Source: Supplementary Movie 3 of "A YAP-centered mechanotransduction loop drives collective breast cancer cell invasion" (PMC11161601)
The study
The authors grow tumour organoids from mammary carcinomas of MMTV-PyMT mice in 3D gels, and test how collagen I and the transcriptional coactivator Yap relate to invasion.

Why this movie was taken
To assess the role of Yap in how organoids act mechanically on the surrounding matrix. "Mixed" organoids (luminal plus basal-like cells) carry a doxycycline-inducible Yap shRNA. They were kept with or without doxycycline for two days, then embedded in collagen I (2 mg/mL) with 1 µm fluorescent beads and imaged immediately. Left panel: - DOX (shRNA not induced); right panel: + DOX (Yap knockdown). Grey is the transmitted-light view, with the organoid as the dark round body; the yellow dots are taken to be the beads, which report local movement of the gel. White circles and lines are overlaid and not explained; they probably mark tracked beads. Confocal time lapse, one frame about every 37 min, clock in hours from 0.0 to 5.6 h. Field 820 x 362 µm for both panels; scale bar 50 µm.

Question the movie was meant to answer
Do beads around the organoids change position over time, in what direction and how far, and how do the two conditions compare?

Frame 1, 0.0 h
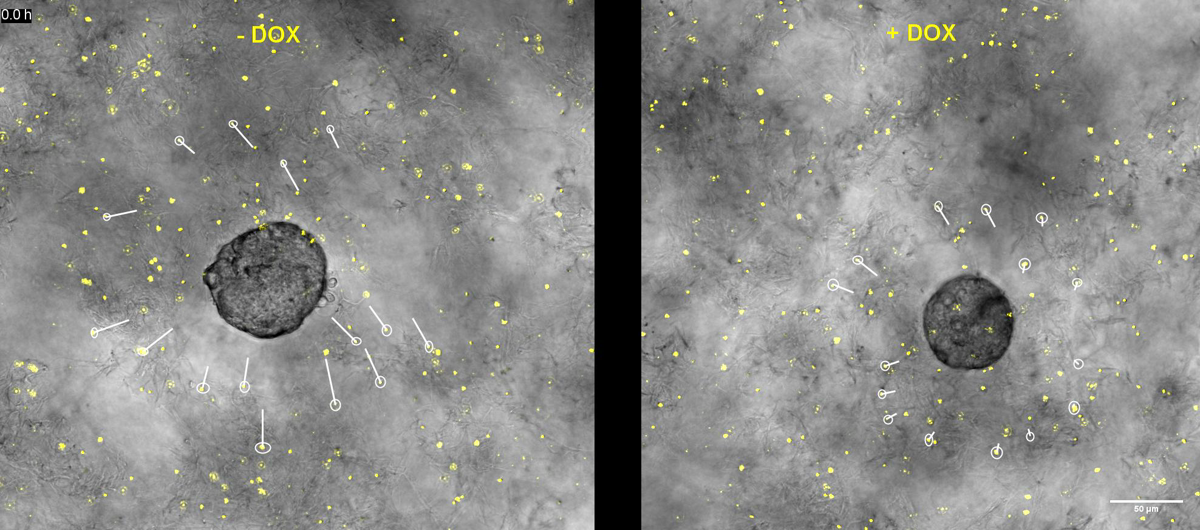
Each organoid is a compact ball of MMTV-PyMT mammary carcinoma cells, luminal and basal-like, newly surrounded by a fibrillar collagen I network whose fine strands are visible in transmitted light. In other systems, carcinoma cells grip collagen through integrins and pull on it with actomyosin; because the fibres are linked, the pull travels well beyond the cell surface, and beads lodged in the gel should be carried with it. Yap enters the nucleus when cells sense tension and, with TEAD factors, drives genes for adhesion and the cytoskeleton. The experiment asks whether cells depleted of Yap for two days can still pull as strongly.

At time zero both organoids are rounded and cohesive, with no obvious strands of cells invading the collagen. The control has a slightly uneven edge, with a bulge on one side and a few small rounded bodies, perhaps blebs or shed cells, on the other; the knockdown organoid is smoother. The control is also larger, about 80 versus 60 µm across, so it may pull harder for that reason alone. The lines, already drawn mostly toward each organoid and longer around the control, are probably the complete bead tracks, but no displacement can be seen yet.

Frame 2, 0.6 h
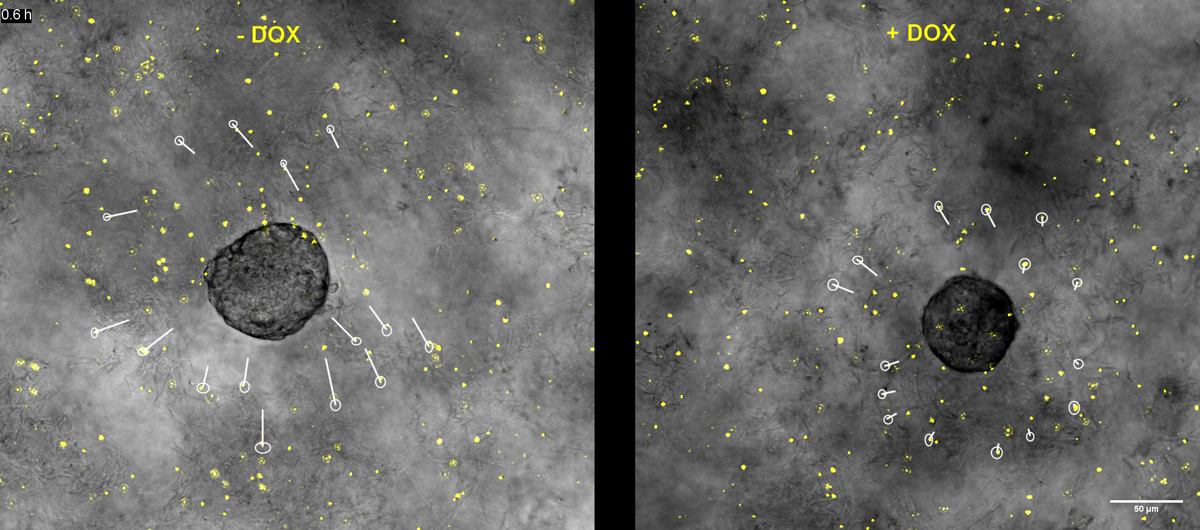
The control organoid has begun to load the collagen. Once a shared drift of about 1 µm is set aside, beads within 60 µm of it close in by about 2 µm, those just above it by about 3–4 µm, and even gel more than 100 µm away by a little over 1 µm, so the pull already spreads far through the linked fibres. Around the Yap-depleted organoid most of the bead motion is the same drift of the whole field, but beads on opposite sides also converge by just under 1 µm. Its cells therefore seem to pull from the start, about half as hard in terms of distance, although one interval is little to judge by.

Both organoids stay compact, without invading strands. The control's bulge has flattened, perhaps as cortical actomyosin rounds up the surface after embedding; of the small bodies at its other edge, one is still sharp and another has blurred, so they have not been resorbed. The knockdown organoid's edge is a little rougher, perhaps because its cells are beginning to probe the collagen. The lines have not changed while the beads have barely moved, which supports reading them as a fixed overlay of the full paths.

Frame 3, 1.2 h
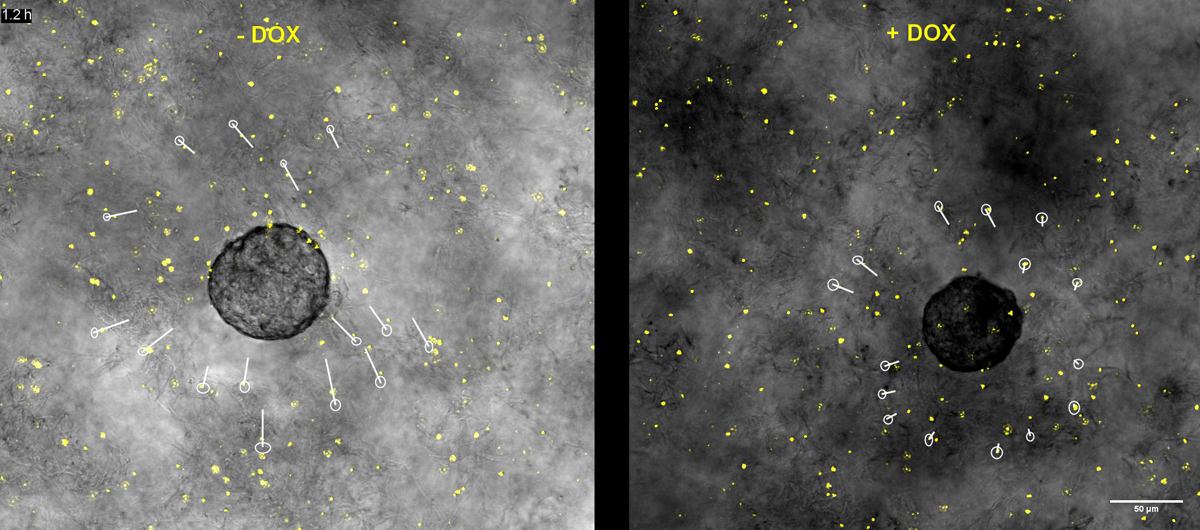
The control organoid is now clearly pulling on its collagen. Beads just above it moved about 4 µm toward it, those farther up 2–3 µm, and tracked beads below its flank rose 3–4 µm. Opposite directions rule out simple drift and fit a contractile body loading a linked fibre network. The pull fades only slowly: allowing for drift, beads near the organoid come in by about 2.4 µm and beads more than 100 µm away still by about 1.7 µm. Such long reach is expected of strain-stiffening collagen around tumour spheroids (PMC7192581). Beads beside one flank seem barely to approach, but the whole gel drifts about 1 µm past that side; with this removed they do come in, less than those above. The control's early bulge has been drawn in and its outline is nearly circular, yet its diameter hardly changes, so cells are probably hauling fibres inward, likely by actomyosin, rather than the whole ball shrinking. The rounded bodies at its edge remain, blurrier.

Around the Yap-depleted organoid, beads move by about 1 µm or less, with a convergence of only about 0.7 µm. Yet its outline has become lumpier and bulges on one side, so its cells are changing shape while exerting little net pull. Its smaller size remains a confounder.

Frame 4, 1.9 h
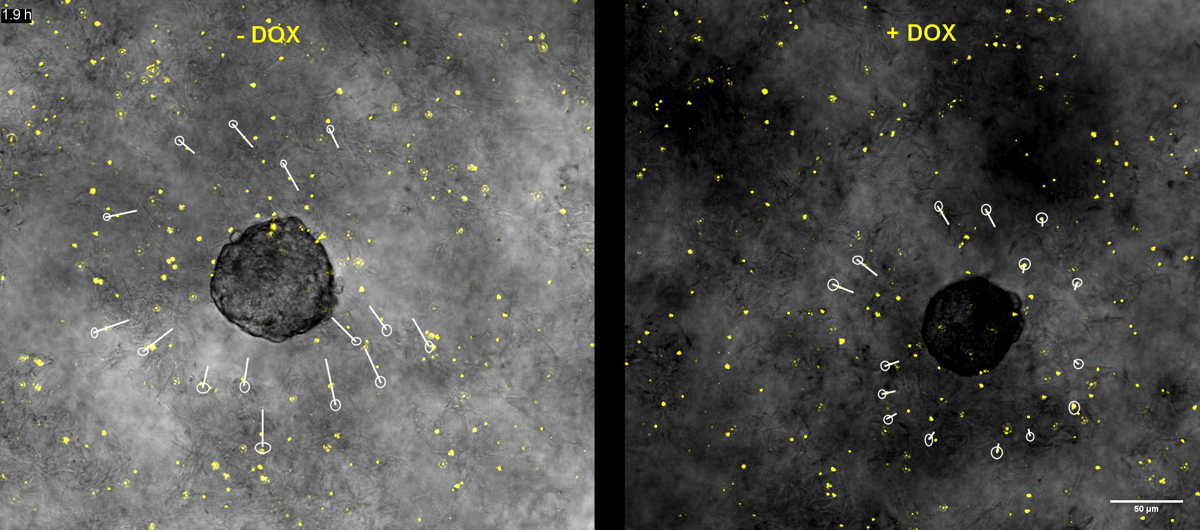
The control organoid keeps hauling collagen inward, and the strongest pull has moved from the gel above it to the gel beyond its lower flank. Beads there came about 4–6 µm toward it in this interval, while those above came in by under 2 µm. Beads about twice as far out moved 2–4 µm, and even gel more than 100 µm away still converges by about 1.5 µm, so the whole network around it is being gathered. Tracked beads are leaving their circles along the lines, which supports circles as starting points.

The control's outline has become uneven, with a new bulge on top, a round lobe on its shoulder and rounded bodies sharper again at one side, yet it has not shrunk. Its surface cells are probably remodelling their cortex and adhesions while actomyosin pulls fibres in; no invading strand is visible.

The Yap-depleted organoid also has surface bumps, the largest a rounded lobe on one flank. Its nearby beads converge by about 1 µm, and those just above it by 2–3 µm. It is therefore pulling, but over less than half the distance of the control, which fits weaker force production or weaker coupling to collagen, though its smaller size still confounds the comparison.

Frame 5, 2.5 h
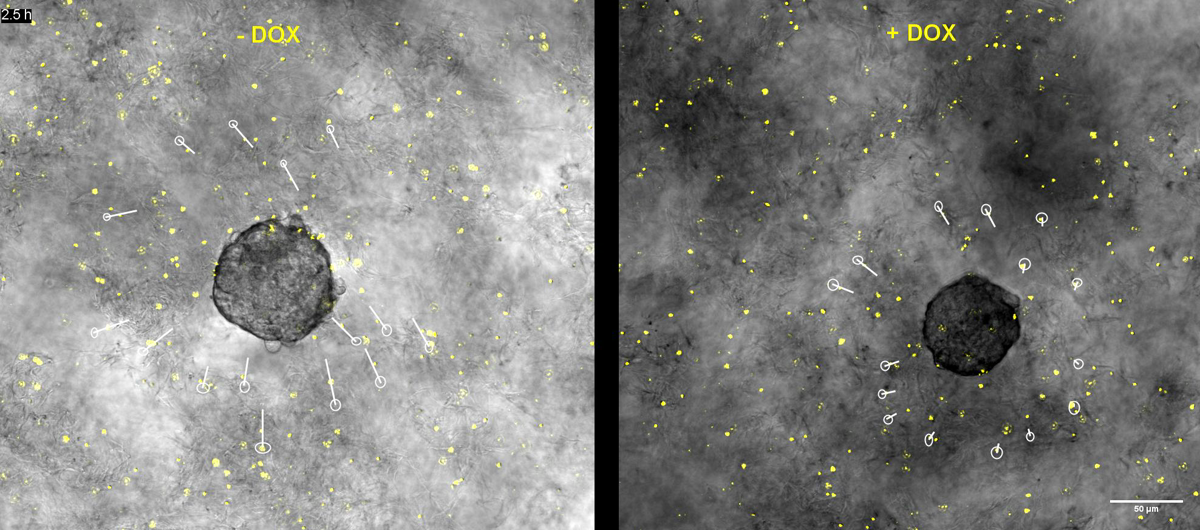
The control organoid is still drawing in collagen, and over this interval the pull is clearest beside its lower flank. The nearest beads there moved about 4 µm toward it and a cluster farther out moved 2–3 µm, while beads above the organoid and beside its middle came in by only about 1 µm, so traction remains uneven. Averaged around the organoid, beads approached by about 1.5 µm, against about 2.5 µm in the last interval, perhaps because stretched fibres increasingly resist, though one interval is not a trend.

The control also shows a pale, rounded protrusion at its base and small lobes on top. These could be blebs, where cortical contraction pushes membrane outward, or loosened cells; none looks like an invading strand.

The Yap-depleted organoid has a slightly angular outline and keeps the lobe on its flank. Beads around it creep in by about 0.7 µm with almost no drift, so a weak net pull persists. Fibres look sharper even far from both organoids, which fits a change in illumination or focus rather than collagen bundling.

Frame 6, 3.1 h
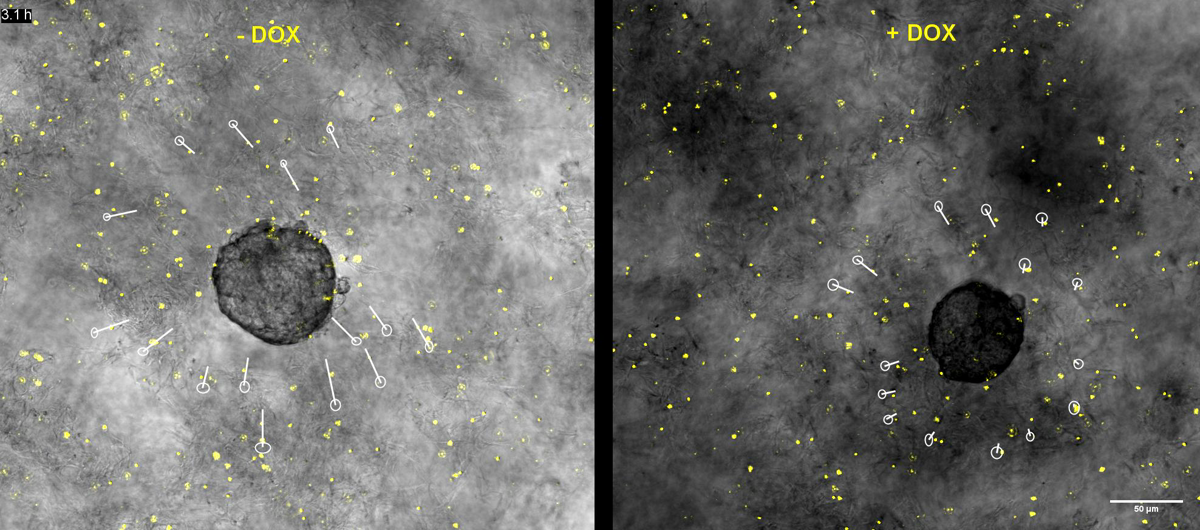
The largest motion this interval is not traction. In the Yap-depleted panel, beads near the organoid's flank and beads far out in the gel all move about 5 µm the same way, and the organoid moves by a similar amount. The gel and organoid are therefore displaced together, probably by a sudden shift of the stage or mount or of the frame alignment. Beneath this shift beads still close on the organoid by about 1 µm from opposite sides, as they did in the earlier intervals, so its weak pull goes on. The shift runs along the longest knockdown tracks and against the pull expected on the opposite flank, where tracks are shortest, so raw track lengths mix drift with traction.

The control organoid is still gathering collagen, most of all from below, where nearby beads rise by about 4 µm. Gel more than 100 µm away converges by about 2 µm, as much as the average near the organoid, so force now travels far through the stretched network. The organoid has not shrunk, so hauling of fibres remains the better explanation. Its pale basal protrusion is gone, which favours a transient bleb, though focus could also hide it. The lobe on the knockdown organoid's flank now stands out as a rounded bud, probably a bleb or loosened cell, so low net pull does not mean its surface is inactive.

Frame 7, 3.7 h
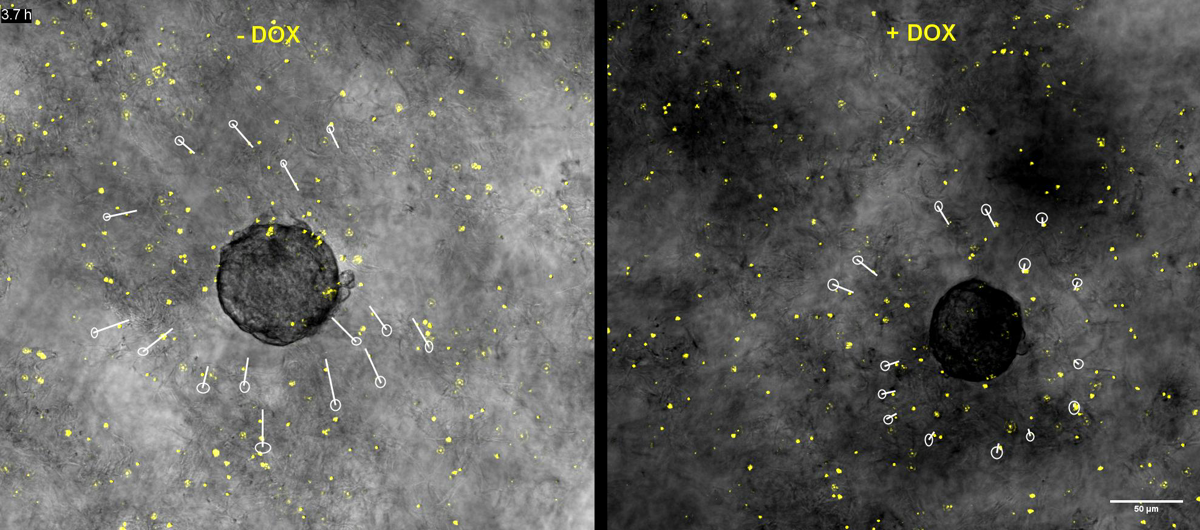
The control organoid is still drawing in collagen from below one flank. Nearby bead clusters rise about 4 µm, beads farther out 2–3 µm, and distant ones about 1 µm, a gradient that again fits traction. The average approach, about 2 µm, matches most earlier intervals, so the gel's resistance has not visibly stalled the pull. The organoid keeps its diameter and moves less than 2 µm sideways, about half of which the whole gel shares, so it is hardly pulling itself along. The rounded bodies beside it, larger than before, move up about 5 µm; they may be carried by the gathering gel or by a slight turn of the organoid. Its top has smoothed and no strand invades.

Around the Yap-depleted organoid, beads converge by a little over 1 µm, its strongest interval so far: those below rise about 3 µm and those above come down about 2 µm. Its upper bud is no longer visible and a small bump sits lower down, so surface activity and weak traction go on together.

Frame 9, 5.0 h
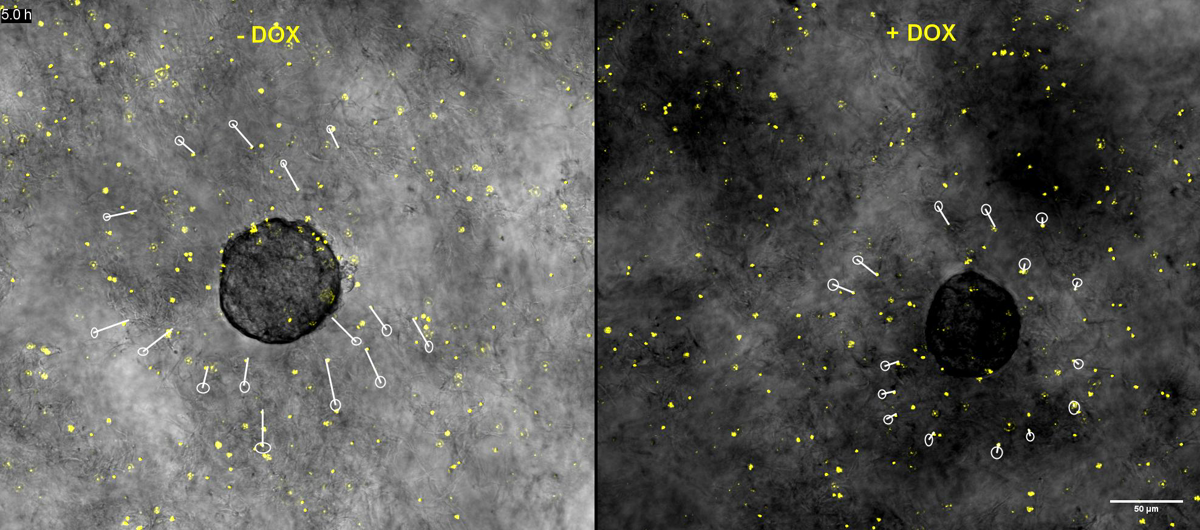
The Yap-depleted organoid now shows its clearest local pull on the collagen. Over this longer interval (1.3 h), beads just above it came down by about 3–4 µm while its upper edge rose roughly 5 µm to meet them. Averaged around the organoid beads drew in by about 1.5 µm, and distant ones moved about 1 µm or less. Opposed motion of cells and nearby gel cannot be drift alone and fits cells gripping fibres and hauling themselves toward them. The organoid has lengthened toward these beads, its top has become peaked and its side bump is gone, so surface cells there may be reaching into the matrix, but there is no invading strand. Because weak convergence was present earlier, Yap depletion appears to weaken traction rather than abolish it, perhaps because knockdown is partial or varies between cells.

The control organoid keeps its diameter and draws beads in by a further 3–4 µm over the same time, more slowly toward the end. Several tracked beads now lie at or near the inner ends of their paths, and others have been drawn onto its rim, so much of its gathering is already done. The rounded bodies at its side are blurred, through breakdown or loss of focus.

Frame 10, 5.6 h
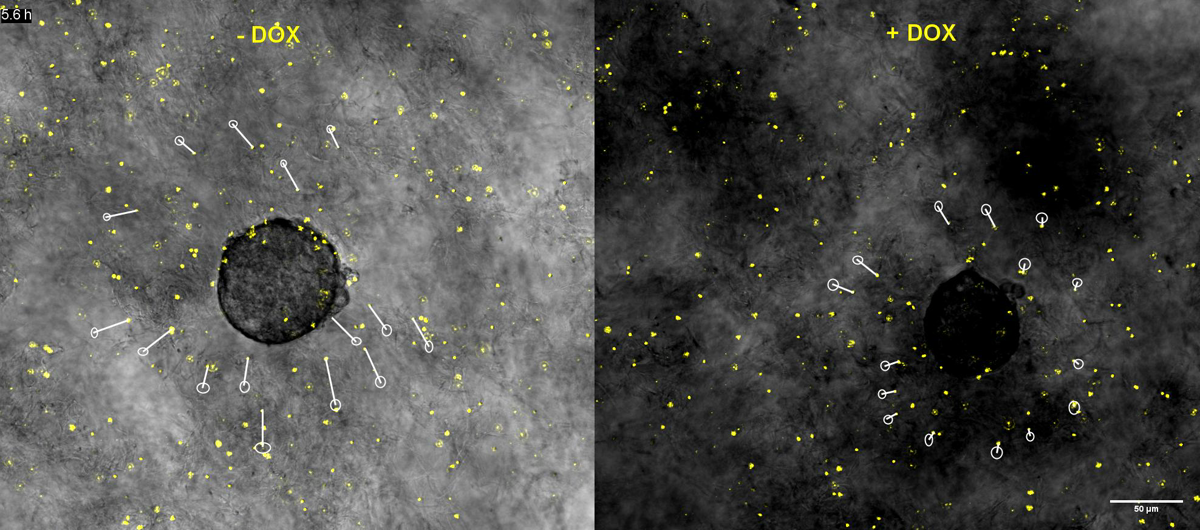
The control organoid has slowed its gathering without stopping. Beads around it still approach by a little over 1 µm, about half the earlier rate: those below its flank by 1–2 µm, some on the opposite side by 2–3 µm, and distant ones by about 0.5 µm. Cell pull and the resistance of stretched fibres may be nearing balance. Tracked beads now sit at the inner ends of their lines, confirming that the lines are net paths. Rounded bodies on its flank are sharp again, which favours focus over breakdown at 5.0 h; one is cell-sized, perhaps a bleb or loosened cell.

The Yap-depleted organoid has stopped drawing in beads overall. Its peaked top is more pointed, and the beads just beyond the tip, which had been approaching, have moved back out by about 1–2 µm as the tip advanced. This fits cells pushing into the gel there, or a brief release of tension. Two rounded bodies have appeared on its shoulder, but no strand has formed.

Overall, control paths run inward on all sides, about 13–32 µm, against about 3–17 µm after knockdown, where the longest follow the shared shift. With drift removed, beads within 60 µm came in by about 17 µm and 8 µm. The smaller knockdown organoid is only a fifth narrower, so size alone is unlikely to explain a twofold gap. This supports Yap-dependent traction, but from one organoid each.

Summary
Carcinoma cells can pull on a collagen gel because the fibres they grip are linked, so force generated at the organoid surface, probably by actomyosin, also moves beads far beyond it. At 0.0 h both organoids were compact. The control organoid was gathering collagen from the first interval, by about 2 µm every 37 min close to it, and gel more than 100 µm away followed with little loss, as strain-stiffening collagen does around other tumour spheroids (PMC7192581). The strongest pull moved from above the organoid to below it. Gathering went on at nearly this rate past 3.7 h and had slowed to about half by 5.6 h, perhaps as stretched fibres balanced the pull. The organoid did not shrink, so it hauled fibres inward.

The Yap-depleted organoid also pulled from the start, by only about 0.6–1.2 µm per interval, hidden at 3.1 h beneath a 5 µm shift of the whole field. Its clearest local pull came between 3.7 and 5.0 h, above a growing peak; by 5.6 h net gathering had paused. Knockdown weakened traction rather than abolishing or delaying it. Neither organoid sent out an invading strand.

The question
Beads move inward around both organoids, but farther around the control. Its marked paths measure about 13–32 µm (average about 20) from all sides; after knockdown they measure about 3–17 µm (average about 8), the longest lying along the shared shift. With drift removed, beads within 60 µm close in by about 17 µm around the control and 8 µm around the knockdown. Comparing 0.0 with 5.6 h shows the full displacement; 0.6 and 1.2 h show that both start early and differ in rate.

The movie answers direction and distance clearly for these two organoids, but only partly tests Yap's role. The control is larger (about 80 versus 63 µm). In a model of spheroids in collagen, equal contractile pressure gives displacements in proportion to radius (PMC7192581); scaled this way the control still moves its gel about 1.7 times as far, so size explains only part of the gap. There is one organoid per condition, and doxycycline alone is not controlled for here. In the companion movie of luminal organoids with inducible active Yap, beads converge over about a day with doxycycline, which makes a general block of pulling by the drug less likely.

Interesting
The Yap-depleted organoid grows a peak by 5.0 h as beads above it approach; by 5.6 h the tip has sharpened and those beads move back out by 1–2 µm. A few cells with residual Yap, or basal-like cells, may first pull and then push there. The peak and the reversal are visible, their cause uncertain. Labelling Yap and keratin 14 and imaging longer would test this and show whether a strand follows.

The control pulls unevenly, and its beads below end up travelling farther than those above. The organoid's own sideways shift of about 7 µm is nearly matched by drift of the whole gel, so it is not evidence that it pulled itself along. Unequal traction, uneven gel stiffness or residual drift could make the asymmetry. Three-dimensional traction mapping with fixed reference marks, with and without a myosin inhibitor, would separate these.

Both surfaces form short-lived lobes, even when net pull is low, so Yap loss may impair coupling to collagen more than cortical activity. This is tentative, since some lobes may be shed cells or focus changes. Membrane, active-myosin and integrin reporters in size-matched organoids would test it.

